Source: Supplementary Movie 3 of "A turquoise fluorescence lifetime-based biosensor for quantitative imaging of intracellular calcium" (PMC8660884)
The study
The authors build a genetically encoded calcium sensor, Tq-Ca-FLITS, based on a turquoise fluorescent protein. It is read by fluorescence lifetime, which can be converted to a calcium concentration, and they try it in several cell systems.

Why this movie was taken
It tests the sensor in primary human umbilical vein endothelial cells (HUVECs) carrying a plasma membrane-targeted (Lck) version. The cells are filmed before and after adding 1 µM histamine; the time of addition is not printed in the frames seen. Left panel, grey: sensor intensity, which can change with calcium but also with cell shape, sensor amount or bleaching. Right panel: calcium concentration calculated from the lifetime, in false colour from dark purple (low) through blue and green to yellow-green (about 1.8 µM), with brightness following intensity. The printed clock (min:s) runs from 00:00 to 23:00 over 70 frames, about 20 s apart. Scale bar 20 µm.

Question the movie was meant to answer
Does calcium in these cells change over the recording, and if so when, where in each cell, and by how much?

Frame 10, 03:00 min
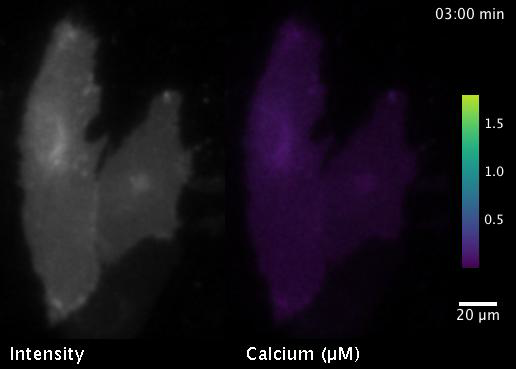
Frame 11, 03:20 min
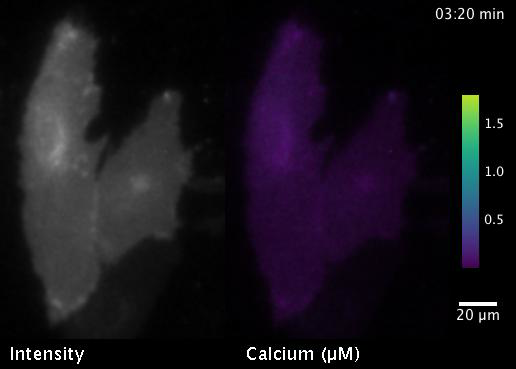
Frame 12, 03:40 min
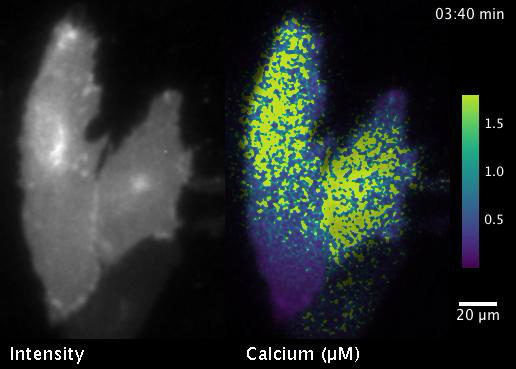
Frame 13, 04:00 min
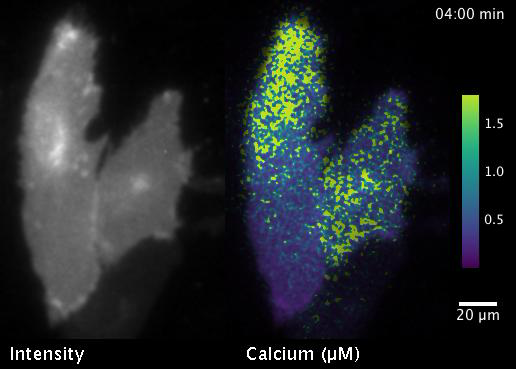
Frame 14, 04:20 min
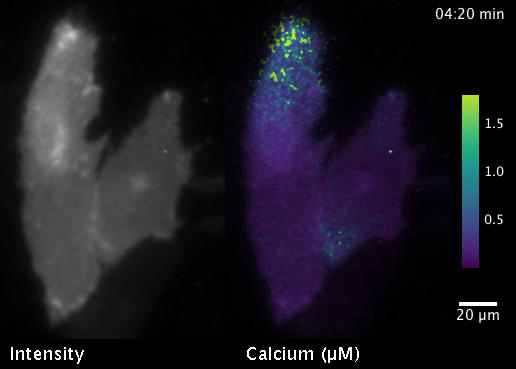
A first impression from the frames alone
Each calcium event in the long cell seems to drift from the middle toward the same tip, more slowly than a classical wave. Seen: the pre-surge ramp starts around the sensor-rich middle (02:20 to 03:00). The surge then clears from the middle first and from the extreme upper end last (04:00 to 05:40). In the second rise the highest readings lie along the upper flank at 07:20 to 07:40 and at the extreme end by 08:20. In the third they lie on the upper flank at 11:40, nearer the end at 12:20, and leave a residue at the end at 12:40. Inference: initiation site and last-emptied site differ, and the order repeats. The shift takes tens of seconds over roughly 20 to 30 µm, about 1 µm/s or less, whereas regenerative calcium waves commonly run at several to tens of µm/s. This could be a slowly migrating release zone, a gradient of ER refilling, or simply slower clearance at the thin tip. The notes describe a fixed favoured site but do not unify the direction.

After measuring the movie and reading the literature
Calcium bursts fade last at one end
After histamine, four calcium bursts in one elongated blood-vessel cell all faded last at the same tip, but none of them clearly started in the cell's middle, so the apparent drift is mostly uneven fading.

The needed test that came out against the finding is the start. In none of the four post-histamine events of the long cell does calcium clearly begin in the middle and reach the tip afterwards. The surge's first step is largest at the tip, though only in intensity, since lifetime in that frame is unreliable. The second rise starts about 22 µm from the tip and spreads both ways, the third is nearly simultaneous over the last 28 µm, and the fourth starts 12-18 µm from the tip. The third's start site depends on threshold. A weak hump in the middle at 02:20-03:00 is real but comes before the histamine arrow in Fig. 5b.

What is seen is the fall. In 4 of 4 events calcium drops last at the same tip: 32 s later than 40 µm away in the second rise, 16 s in the third, 21 s over 35 µm in the fourth. In the surge the order also holds at a calcium level well below the sensor's ceiling, so saturation does not explain it. Peaks are clearly later at the tip in 2 of 3 later rises, marginally in the third of them. Movement is under one pixel.

I read this as a favoured end zone where calcium rises within about one frame and persists longest. A drifting zone is not excluded. A footprint with slower decay at the tip and a zone creeping at about 0.2 µm/s fit equally well. Learned from the second rise, the decay model predicts the third slightly worse than the creeping zone and the fourth slightly better; in the fourth neither beats the static shape. Favouring shrinkage, the tipward shift appears during the fall in 3 of 3 later rises and is inconsistent during the rise. The cause, such as local entry, release or ER refilling, is untested: the movie has no such measurement and 20 s frames cannot time a wave.

The neighbouring cell's surge also clears last at one corner. Its second rise peaks in one frame everywhere and only lingers there; its third is too weak to order. So the order along the axis is counted in one cell, and no other movie could test it.

The source paper already plots a tip region with all four events, peaking later than a lower region, but does not describe the order; Fig. S14 has no positions. The nearest paper opened, PMC11213468, reports end-restricted oscillations in elongated endothelial cells under flow, HUVECs included. What is left as new is the fading order in one histamine-treated cell: a modest case of a known kind.

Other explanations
1) A release zone that truly drifts tipward, about 25%. For: a moving Gaussian at 0.16-0.26 µm/s fits the 2nd-4th events with R2 .994, .989, .949 against .978, .973, .940 for a static Gaussian, and speed learned from the 2nd transfers. Against: the tipward shift is in the fall in 3 of 3 and inconsistent in the rise; onset in the 2nd spreads both ways; in the 4th a free static shape fits better (.968).

2) Sensor saturation or non-linearity, about 5%. It could prolong the surge at the tip. Against: the surge order holds at a 0.19 µM crossing and the later rises stay at or below about 0.3 µM.

3) Slow passive clearance at a thin tip: a version of position-dependent decay, geometrically unlikely, untested.

4) Diffusion from a fixed shape with uniform decay, below 3%: no gain over a static shape (local optimiser, so weak).

5) Movement, focus or bleaching, below 2%: drift <=0.75 px, and colour agrees.

6) Gradient of ER refilling: cannot tell.

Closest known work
Nearest: PMC11213468 (opened, passages). Same: calcium oscillations restricted to one end of elongated endothelial cells, HUVECs included, tied there to caveolin-1-rich membrane and TRPV4 entry. Differs: shear flow instead of histamine; no start or clearance order in the passages read. Left as new: only the fall order along the axis in one histamine-treated cell.

PMC4873241 (opened, passages): histamine oscillations in endothelial networks but not in individual cells or monolayers. Whole-cell and coupling question, not position within a cell.

PMC6692577 (abstract opening only): local TRPV4 entry triggering IP3-receptor release; lead only.
PMC3531288 (abstract opening only): waves along chains of endothelial cells.

Memory lead, untested: older reports of endothelial waves starting at caveolin-rich edges; my search did not retrieve one.

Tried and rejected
- Start in the middle: 0 of 4 post-histamine events.
- Static shape times time: already explains 97-98% of variance, so the drift is a small residual.
- Uniform decay with or without diffusion: no gain.
- Moving-source transfer in a check is invalid: it gave R2 -.64 even on the event it was fitted to, an optimiser failure. Replaced by the grid search in a check.
- Colour conversions in checks used wrong colour-bar limits and were discarded; checks use the corrected one.
- Half-rise scaled to each peak exaggerates tip delay; fixed thresholds were used, and these depend on threshold in the 3rd event.
- My earlier statement that the second cell's behaviour supports the case rested on one surge; its later rises support it only weakly.

